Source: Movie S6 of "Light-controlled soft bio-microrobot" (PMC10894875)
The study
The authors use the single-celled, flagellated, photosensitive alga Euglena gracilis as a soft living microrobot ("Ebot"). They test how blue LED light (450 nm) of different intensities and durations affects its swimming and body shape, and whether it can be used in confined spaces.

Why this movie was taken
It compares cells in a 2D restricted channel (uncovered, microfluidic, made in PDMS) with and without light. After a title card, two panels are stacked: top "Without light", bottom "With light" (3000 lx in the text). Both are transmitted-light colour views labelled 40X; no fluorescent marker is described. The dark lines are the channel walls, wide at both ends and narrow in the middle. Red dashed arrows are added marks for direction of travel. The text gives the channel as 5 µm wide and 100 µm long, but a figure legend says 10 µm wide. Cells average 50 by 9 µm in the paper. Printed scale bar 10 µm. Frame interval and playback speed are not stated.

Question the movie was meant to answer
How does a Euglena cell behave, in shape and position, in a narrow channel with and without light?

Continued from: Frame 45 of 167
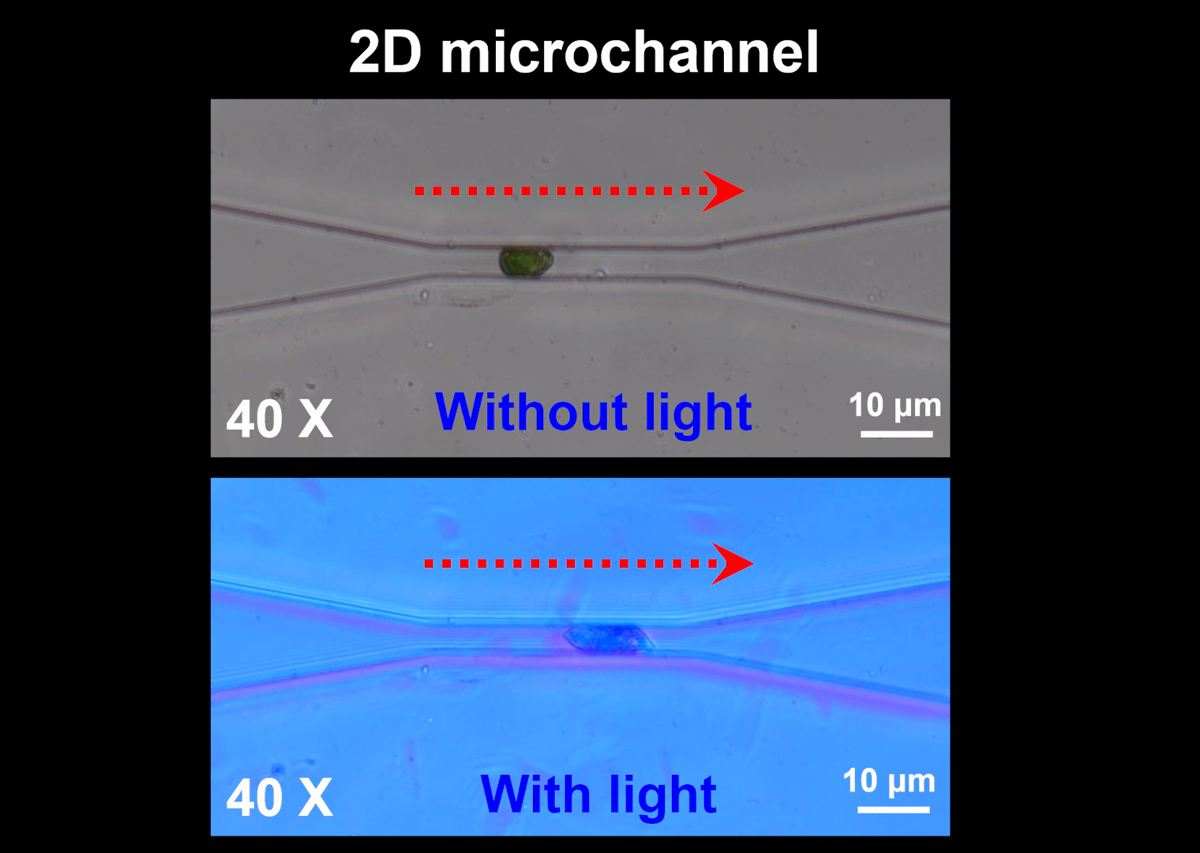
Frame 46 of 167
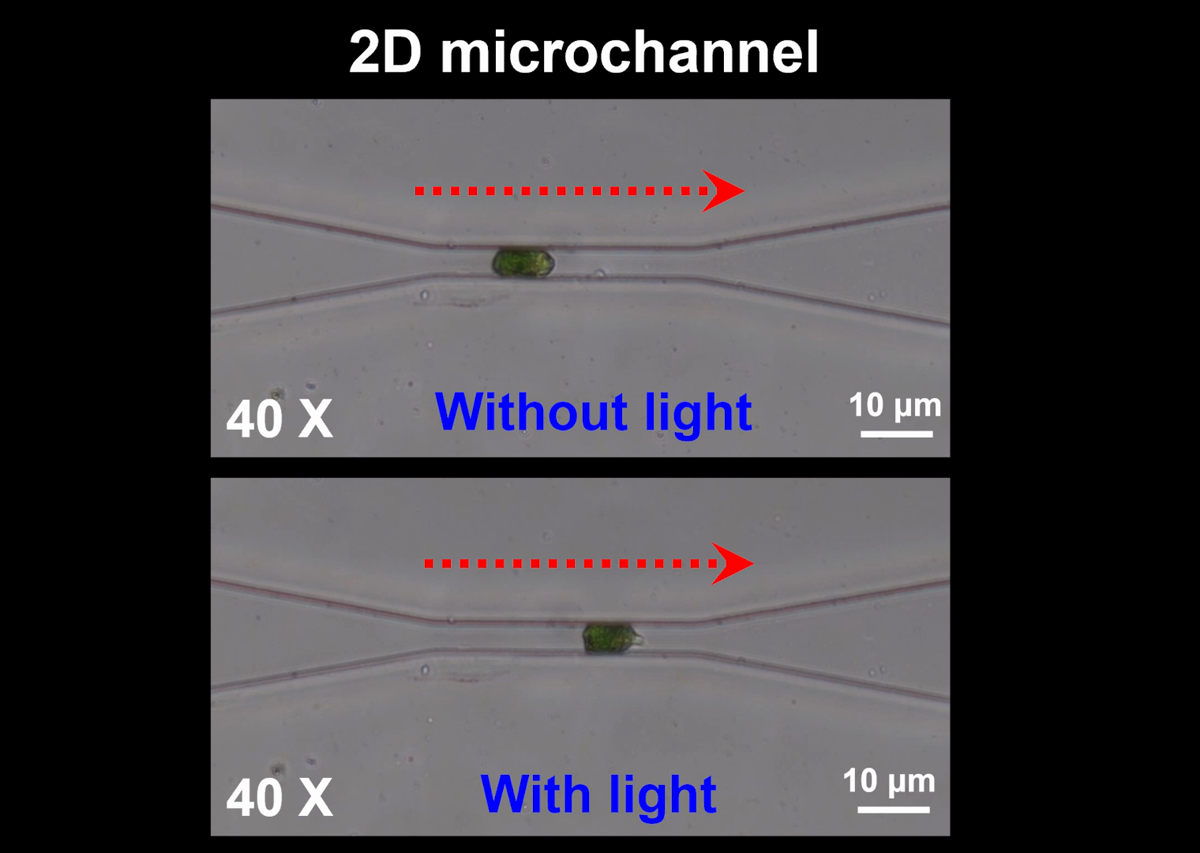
The lit Euglena completes its third contraction, and the blue light is off again by this frame. It loses about another third of its length, so that, with the shortening in the last note, it is now little more than half its extended length, much as after the second pulse. The rear draws forward further than the tip pulls back, and the body becomes a blunt plug pressed against both walls, with a small pale tip projecting from its front. Pellicle sliding may have finished while the light was still on or run on briefly after it; either way the walls probably limit the widening. The repeated outcome strengthens the link to light, although one cell that can also contract spontaneously cannot settle it.

The unlit cell starts to relax from its plug, lengthening by roughly a seventh. Almost all of this comes from its rear slipping backward while its front barely moves, so early extension gains no ground here. Its rear evidently grips the walls too weakly to turn lengthening into forward progress.

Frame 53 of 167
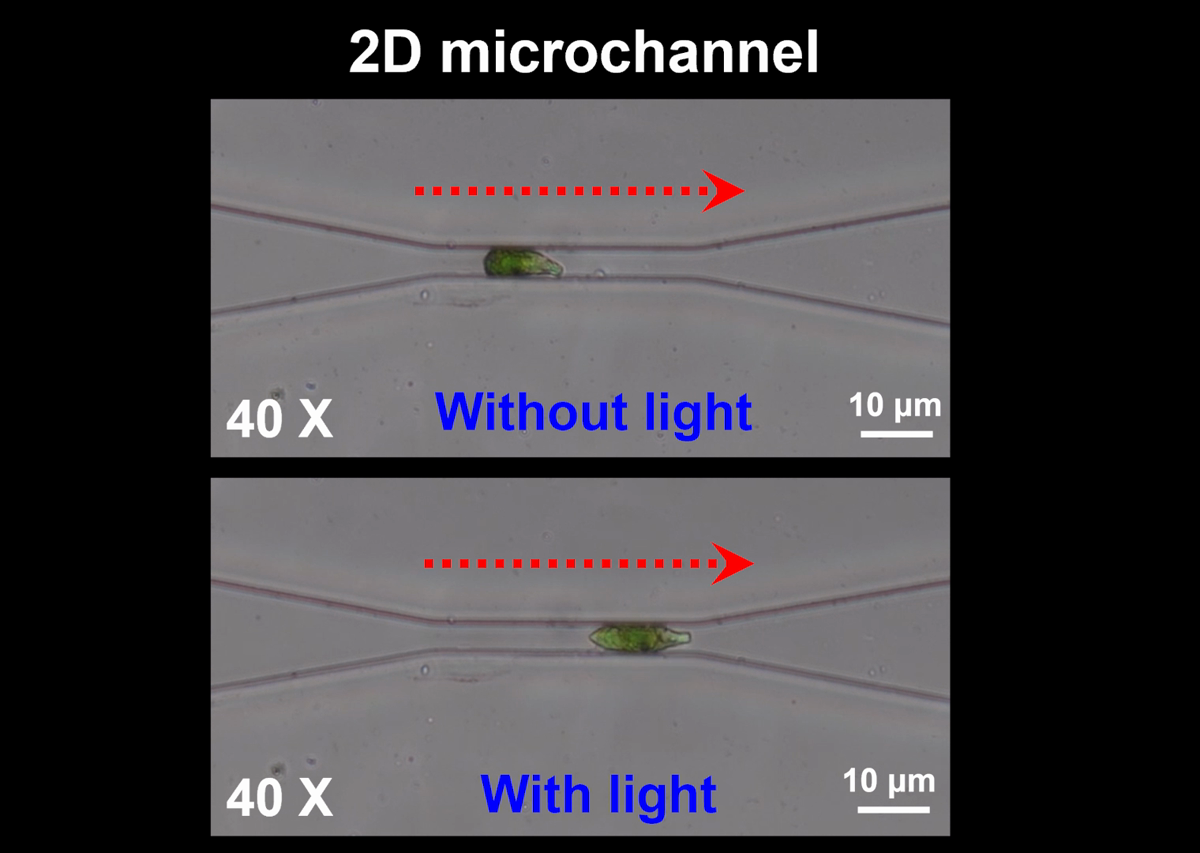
The lit Euglena re-extends after its third pulse too, so all three light-linked contractions have now reversed with no blue light visible. It quickly lengthens by about two-thirds as its neck advances and its rear slips back. The elongated body then moves forward by roughly a fifth of its length with little change in shape, and nearly stalls. Its pale tip swings to one wall and back toward the channel axis, consistent with rolling, so flagellar pull remains the likelier drive for this glide.

The unlit cell keeps cycling but gains no ground: it lengthens by about a quarter, shortens to a near-plug, extends by about two-fifths, then begins shortening again. Its front and rear move apart and together almost symmetrically, so its middle stays in place.

The contrast suggests that metaboly mainly resets the shape and the elongated form does the travelling. Tapered at both ends, that form probably presses on less wall and drags less, whereas the unlit cell's wide rear stays wedged and it shortens before it can glide.

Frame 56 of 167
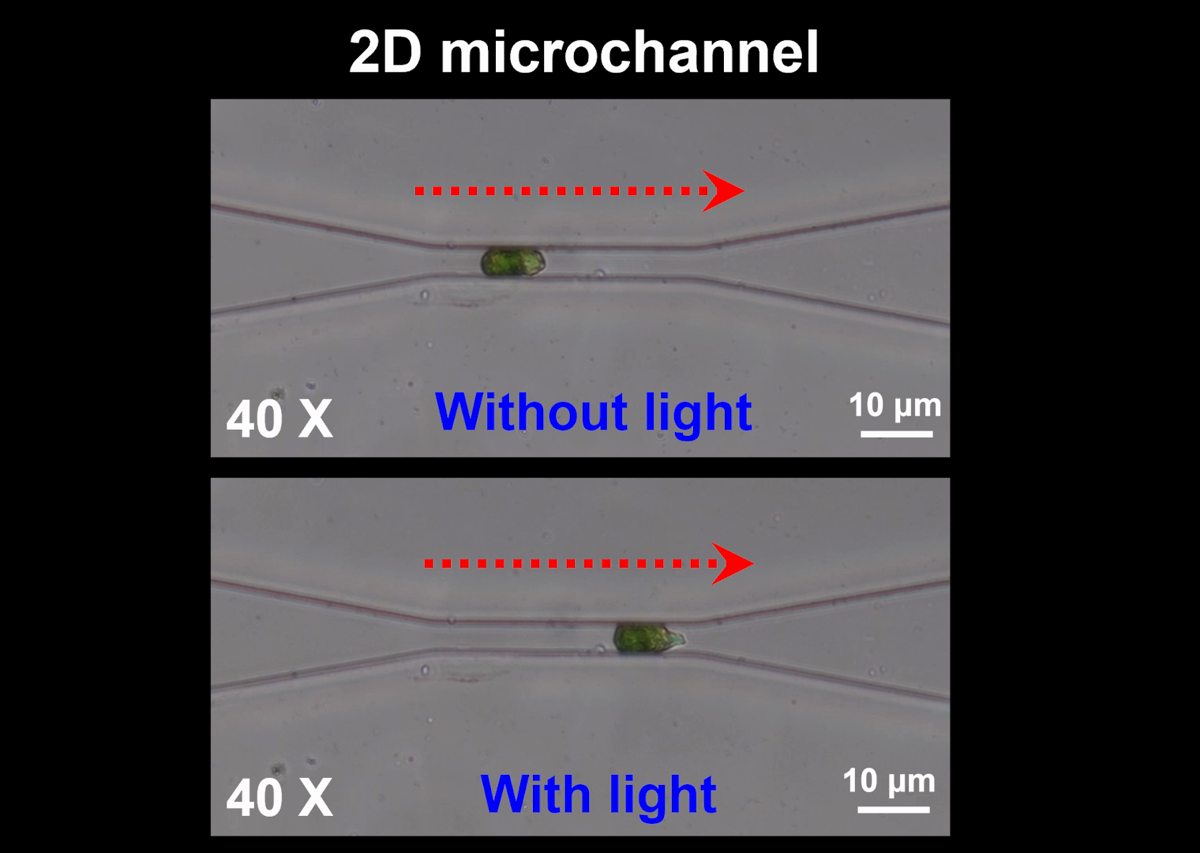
The lit Euglena contracts for a fourth time during a fourth blue pulse. It is still elongated when the light appears and has crept slightly forward, then loses over two-fifths of its length while the light is still on. Its tip pulls back further than its rear draws up, so the contraction gains no ground. This time the plug has clearly formed under the light, and in the first frame without light the cell is already re-extending, by about a quarter. Repeated contraction after a short delay, and recovery as soon as the light is gone, strengthen the case for a light trigger, probably acting through pellicle sliding.

During this re-extension its rear stays in place while a pale neck advances toward the exit. The swollen rear, pressed against both walls, now probably grips well enough to send the lengthening forward, unlike the earlier slips.

The unlit cell also contracts by about a third, mainly by withdrawing its front, then lengthens at both ends and finishes slightly further back. Contraction therefore still does not require blue light, and metaboly without a good anchor can lose ground.

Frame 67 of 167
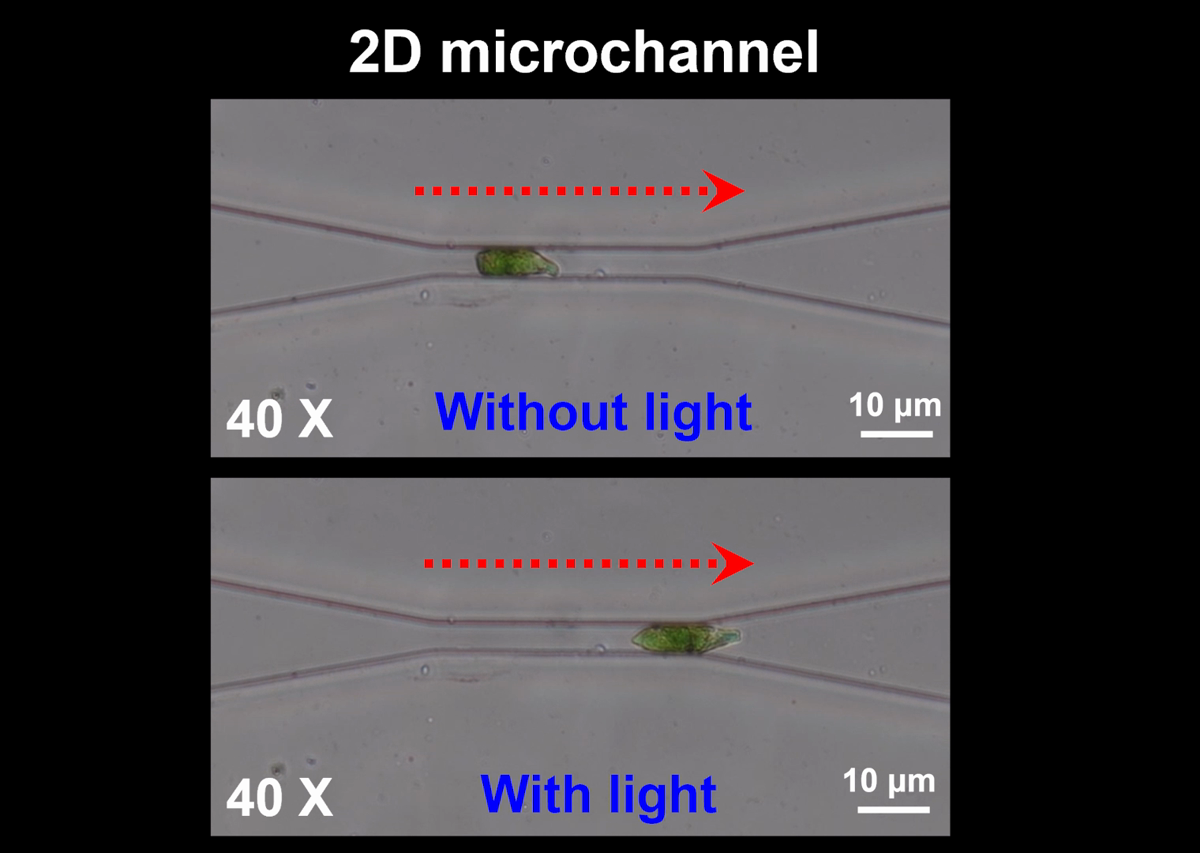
The lit Euglena completes its fourth recovery with no blue light visible, and its tip now leaves the constriction. It lengthens by about half, with a brief partial shortening midway as its rear draws up. Its front advances roughly three times as far as its rear, which slips back only slightly at first, supporting the idea that the swollen rear can act as an anchor. The widening exit may also resist the front less. Once spindle-shaped, the cell creeps forward with little further lengthening, its pale tip swinging off the wall, which fits rolling and flagellar pull.

The unlit Euglena goes through another full cycle without progress. Its neck extends, then withdraws almost completely as the cell contracts by over a third into a plug where the last one stood, and extends again as its rear slips back. Compared at similar lengths, it ends about a seventh of a body length behind. Pellicle sliding evidently works in both cells; what differs is whether the rear holds and whether the cell stays elongated long enough to glide.

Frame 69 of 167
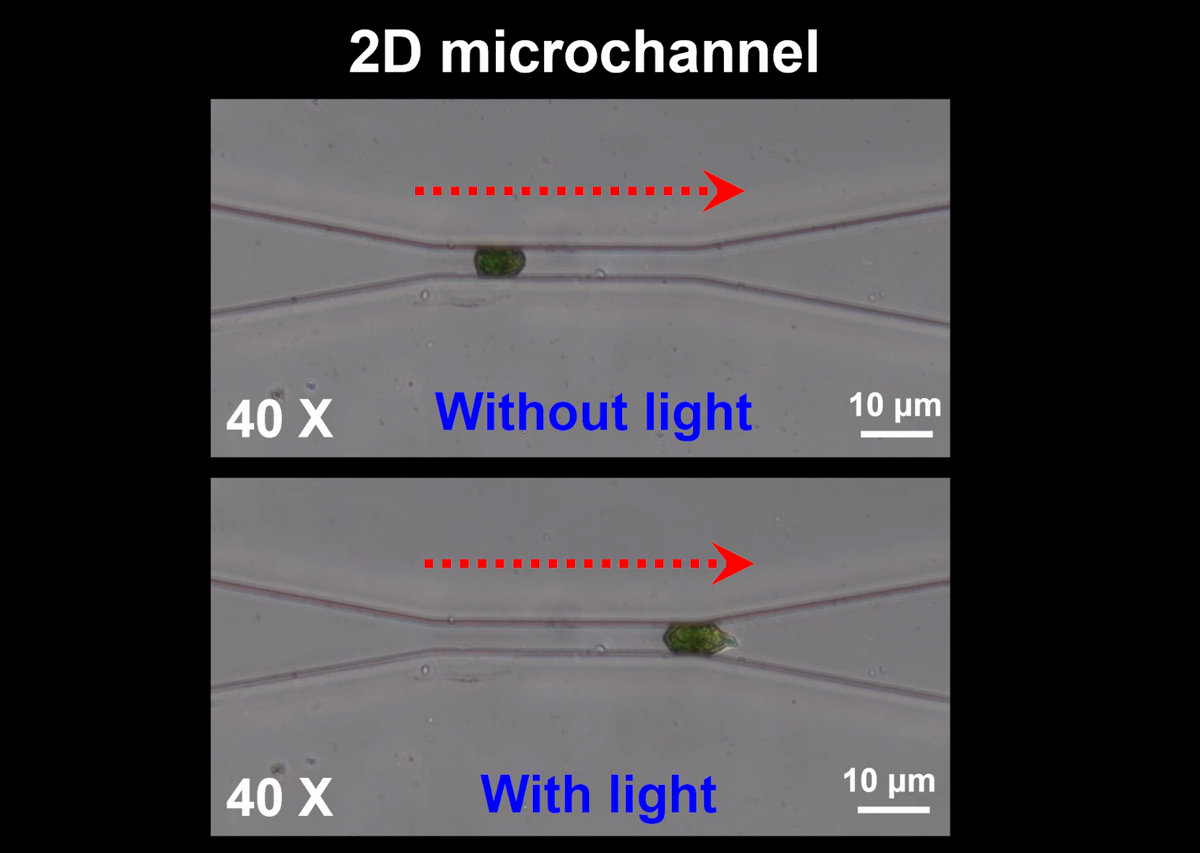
The lit Euglena contracts for a fifth time with a fifth blue pulse, and this contraction carries its bulk forward. It has lost nearly a quarter of its length when the light is visible and reaches about a third after the light is off. Its rear draws up several times further than its pale tip pulls back, and the tip then pokes slightly forward again into the exit. Five pulses with five shortenings make chance less likely, although spontaneous metaboly remains possible. Pellicle sliding probably widens the body against the walls; where they begin to diverge, that swelling may be eased outward, or flagellar pull may hold the front.

The unlit cell contracts by about two-fifths without light, but with the opposite polarity: its rear stays put while its neck withdraws, leaving a rounded plug filling the channel. Similar shortening can therefore gain or lose ground depending on which end holds, so my suggestion that metaboly mainly resets shape was too narrow.

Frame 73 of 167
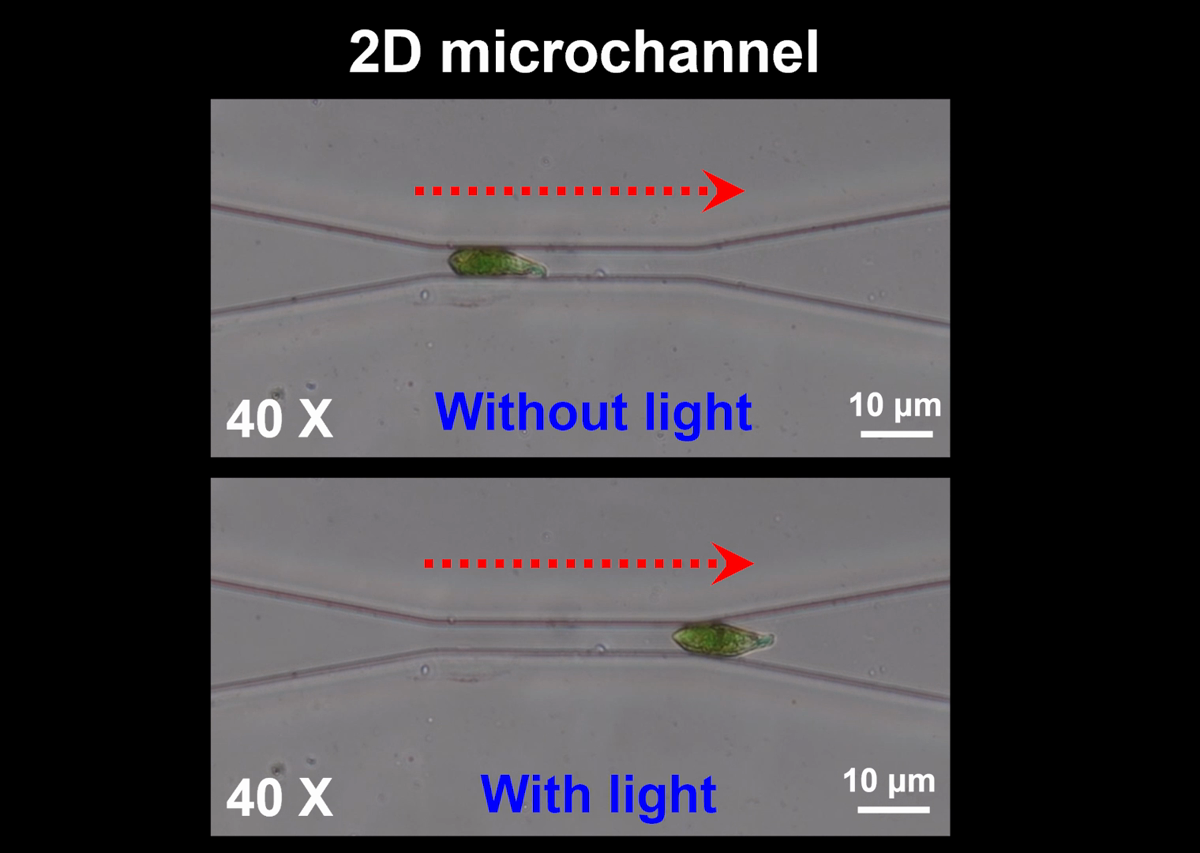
The lit Euglena recovers from its fifth contraction with no blue light visible, and it now gains ground while lengthening. It extends by over a third in two steps. Its tip first advances while its rear slips slightly back, then the rear draws up with a brief shortening, and the neck reaches further into the exit. The rear finishes slightly ahead of its starting point despite being tapered and not filling the channel, so anchoring there cannot be the whole explanation. Diverging walls probably let the front slide out more easily, with pellicle sliding driving the extension and flagellar pull possibly helping.

The unlit cell nearly doubles in length from its plug, but its rear slips back about as far as its neck advances, leaving its middle almost in place. Between parallel walls, neither end seems to grip better. Its pale tip swings from one wall to the other and back, consistent with rolling or neck bending, so activity continues without net travel.

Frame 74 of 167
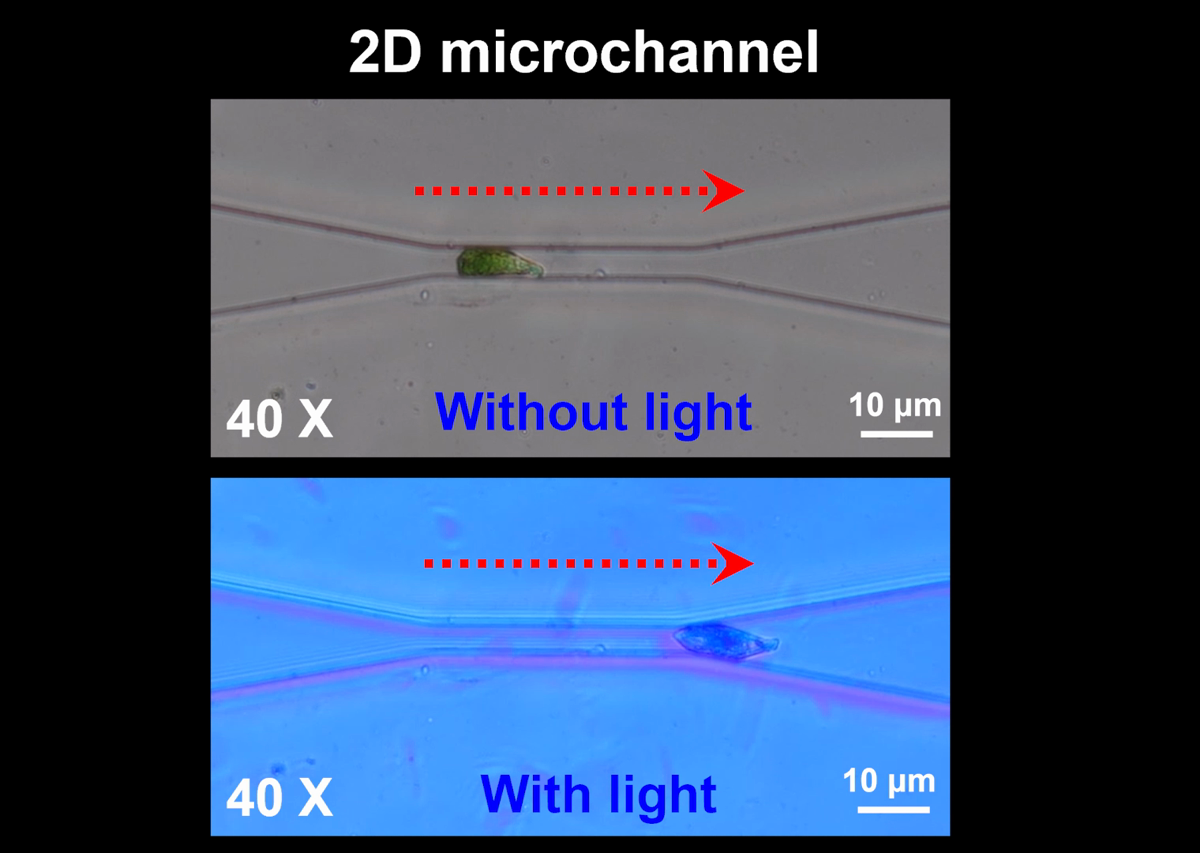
The lit Euglena has not contracted yet as a sixth blue pulse appears: it keeps its spindle shape and nearly the same length, and its body has edged forward only slightly into the exit. Its body now lies obliquely, with the rear half against one wall and the front half toward the other, probably through rolling or slight bending as the walls diverge. The cell has been elongated at first sight of the light in every pulse but the fifth, which was visible only once. This fits a short delay while photoactivated adenylyl cyclase raises cAMP and any signal reaches the pellicle, although the light may also have come on only just before the frame. Whether shortening follows will test the link again.

The unlit cell is the one that shortens here, by about a tenth. Its rear draws forward and changes from tapered to blunt, filling the channel, while its tip pulls back only slightly. Pellicle sliding is probably starting another spontaneous contraction, this time led by the rear, so which end moves varies between cycles even in the same stretch of channel.

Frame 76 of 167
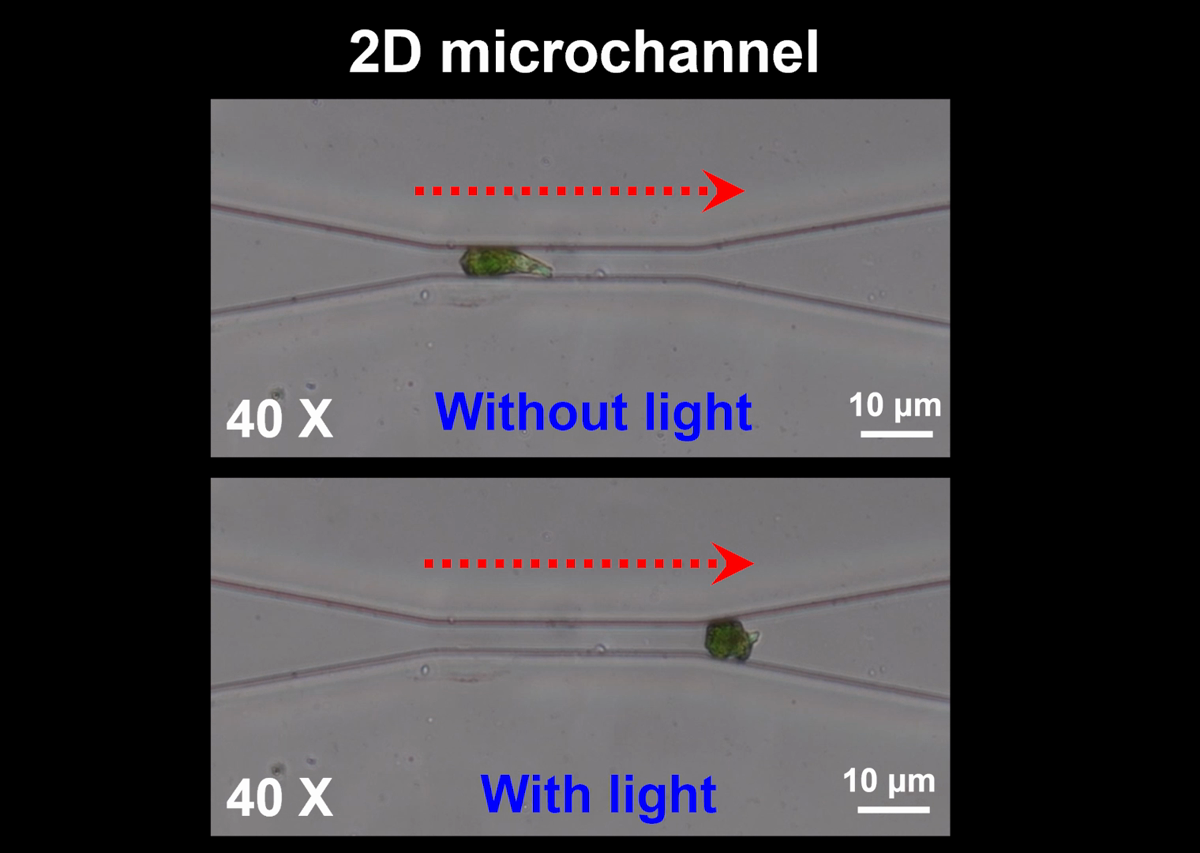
The lit Euglena passes the test set in the last note: it contracts during the sixth blue pulse and is compact in the first frame without light, having lost nearly half its length. Its tip pulls back first, by more than its rear draws up; then the rear pulls forward while the tip holds. This brings the rear to the start of the widening exit, so nearly all the cell has now left the parallel part, although its middle advances only slightly. The body rounds to more than the channel's width, supporting the idea that the walls had limited earlier widening. Six pulses have brought six shortenings, of a fifth to nearly a half. Between them, in the dark, the cell has never shortened by more than about a tenth, while the unlit cell has plugged the channel again and again at irregular intervals. That makes coincidence unlikely, but does not identify the pathway; in other work, light raises cAMP in Euglena within about 0.1 s, and the level drops within about 50 ms of darkness (PMC13024336).

The unlit cell does not complete the contraction I predicted: it re-extends at both ends, then draws its rear up, finishing only slightly ahead. Its partial shape changes still bring little travel.

